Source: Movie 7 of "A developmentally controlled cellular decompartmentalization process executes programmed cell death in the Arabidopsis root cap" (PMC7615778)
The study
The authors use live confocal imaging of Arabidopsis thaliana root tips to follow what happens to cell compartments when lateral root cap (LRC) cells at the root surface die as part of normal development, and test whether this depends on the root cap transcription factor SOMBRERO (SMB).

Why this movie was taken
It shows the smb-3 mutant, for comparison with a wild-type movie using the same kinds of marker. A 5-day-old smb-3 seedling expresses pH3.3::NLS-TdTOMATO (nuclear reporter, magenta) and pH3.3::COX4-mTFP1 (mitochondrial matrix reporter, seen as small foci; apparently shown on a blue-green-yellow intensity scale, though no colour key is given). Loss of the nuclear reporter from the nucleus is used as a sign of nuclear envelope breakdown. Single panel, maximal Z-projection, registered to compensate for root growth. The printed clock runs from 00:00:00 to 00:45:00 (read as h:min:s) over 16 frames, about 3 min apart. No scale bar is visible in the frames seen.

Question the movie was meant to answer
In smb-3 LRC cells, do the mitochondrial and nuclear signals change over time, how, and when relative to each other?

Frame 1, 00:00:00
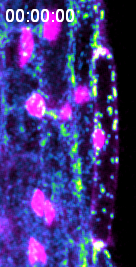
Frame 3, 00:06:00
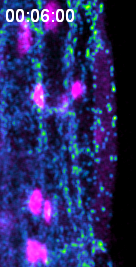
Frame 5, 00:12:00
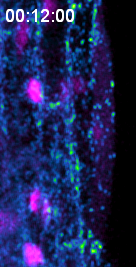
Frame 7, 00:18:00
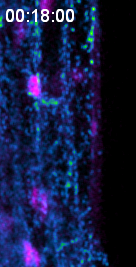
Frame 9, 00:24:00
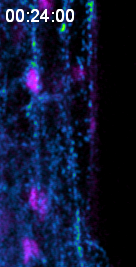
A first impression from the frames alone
Mitochondrial foci outlive nuclear release instead of disappearing before it. In the frames, the nucleus drops to a faint patch between 3 and 6 min. About twenty COX4-mTFP1 foci along the outer face stay in nearly the same places to 12 min, dimmer but still discrete, and are almost gone by 24 min. A weak COX4-mTFP1 haze appears in the interior early, so release is probably partial or mixed between organelles. Many foci hold position after the interior has filled, which suggests they are trapped against the cortex or wall, not floating freely. Inference: without SMB, the inner mitochondrial membrane does not fail all at once, and envelope breakdown does not need complete loss of matrix reporter.

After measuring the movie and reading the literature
Mitochondrial spots outlast nuclear leakage in smb-3 cells
In one dying root-cap cell lacking the SOMBRERO regulator, mitochondrial spots stay visible for at least 6 minutes after the nucleus has leaked, which is the result the paper itself reports from 27 cells.

What could not be tested comes first. There is one scorable smb-3 cell, no second smb-3 mitochondrial movie, and no raw data, so cause and membrane mechanism are outside this check. Two tests went against the first reader or against my own stronger reading; both are below.

In wild-type root cap death, mitochondria lose their matrix reporter before the nucleus leaks. Movie 3 shows this in 3 of 3 dying cells: bright mitochondrial pixels collapse while each nucleus is still bright, and the nucleus drops one frame later. In the smb-3 cell the order is reversed. The nucleus is a faint patch by 6 min, though Fig 3B places its first release nearer 3 min. The outer half of the cell still holds 22, 22 and 21 foci at 6, 9 and 12 min. Twenty-six of 35 foci can be followed to 12 min, well above chance matching. After that the cell flattens abruptly, so later disappearance cannot be scored cleanly.

The haze is seen: interior mitochondrial signal rises from about 1 to 13 by 9 min, still rising after the red signal peaks. Its source is not established. A whole-strip sum suggested a large transfer from foci, but the strip includes a neighbour. Focus contrast in the outer half falls only to 0.68 at 9 min and 0.59 at 12 min, while neighbours fall to 0.82 and 0.81. Reporter already outside mitochondria could spread at vacuolar collapse. Uneven dimming, 0.15-1.02 across 25 foci, favours some real leakage. I rate partial release contributing at about even, and as a firm addition to the paper at 0.25.

The trapping claim fails. Foci were static before the nucleus dropped, and wild-type cells awaiting death also hold theirs still. Holding position says nothing about capture after death. Whether inner membranes fail one by one cannot be resolved at 3-min sampling.

The central finding is the paper's own. Its text says foci 'remained visible after NE leakage and only gradually faded away'. Fig 3B appears to show this very cell, and Fig 3E plots 27 cells, all after nuclear breakdown, against about -3 min in wild type. The commentary repeats it. In lace plant, mitochondrial potential is lost only after vacuole rupture, so late mitochondria are not unusual in plant cell death. What remains is a small, unproven query about the words 'or even entirely absent'.

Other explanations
1. Foci belong to a neighbour. Against: they share the dying cell's drift (match 0.78-0.97); neighbour foci match 0.29-0.40, chance 0.19-0.26. About 0.03.
2. Autofluorescent or wall spots. Against: they dim within minutes, and the paper's single-channel mTFP1 panel shows the same foci. About 0.03.
3. Bleaching or fading of intact mitochondria with no leakage, the paper's 'or even entirely absent'. For: after neighbour correction, focus contrast is still about 0.84 at 9 min and 0.73 at 12 min. Against: individual foci range 0.15-1.02 and the interior signal rises. About 0.3.
4. Haze is reporter already outside mitochondria, spreading at vacuolar collapse. For: bright end caps, the top one losing about 12.7k; the total with caps falls, and vacuolar collapse is marked at this time in Fig 3B. Against: haze keeps rising to 9 min after red peaks at 3-6 min. About 0.35 as main source.
5. Trapping against cortex or wall after death. Immobility precedes the nuclear drop, so not tested. About 0.15.

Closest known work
PMC7615778 (source, opened by passages): the same result, probably the same cell, with n=27. Left over: only the suggestion of partial early leakage instead of absent leakage.
PMC10980337 (commentary, opened): each decompartmentalisation step is impaired or delayed in smb-3.
PMC3466136 (lace plant, opened by passages): loss of mitochondrial membrane potential follows tonoplast rupture. Same in that mitochondria outlast vacuole rupture; differs in species, marker and absence of an SMB mutant.

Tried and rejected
Near-complete transfer of reporter from foci to haze: an area sum suggested foci mass 68.8k to 29.4k and haze 3.4k to 44.7k, but that strip includes the neighbour, foci mass stays near 30k even to 24 min, and focus contrast in the outer half falls only to 0.68 at 9 min before bleach correction. 'Roughly half released' is therefore withdrawn.
Wild-type haze comparison: percentiles are 0 in all Movie 3 regions, so that measure does not detect the faint cytoplasmic release visible by eye and cannot serve as a haze control.
Trapping after death: not supported.
Death-specific arrest of motility: not claimed; deeper foci are crowded in projection and wild-type proximal cells match 0.38-0.84.
Stepwise against smooth decay: the largest interval holds a median 64% of a focus's fall; four intervals with saturation cannot decide.
Second smb-3 cell (nucleus dropping between 9 and 12 min): foci not assignable, not counted.

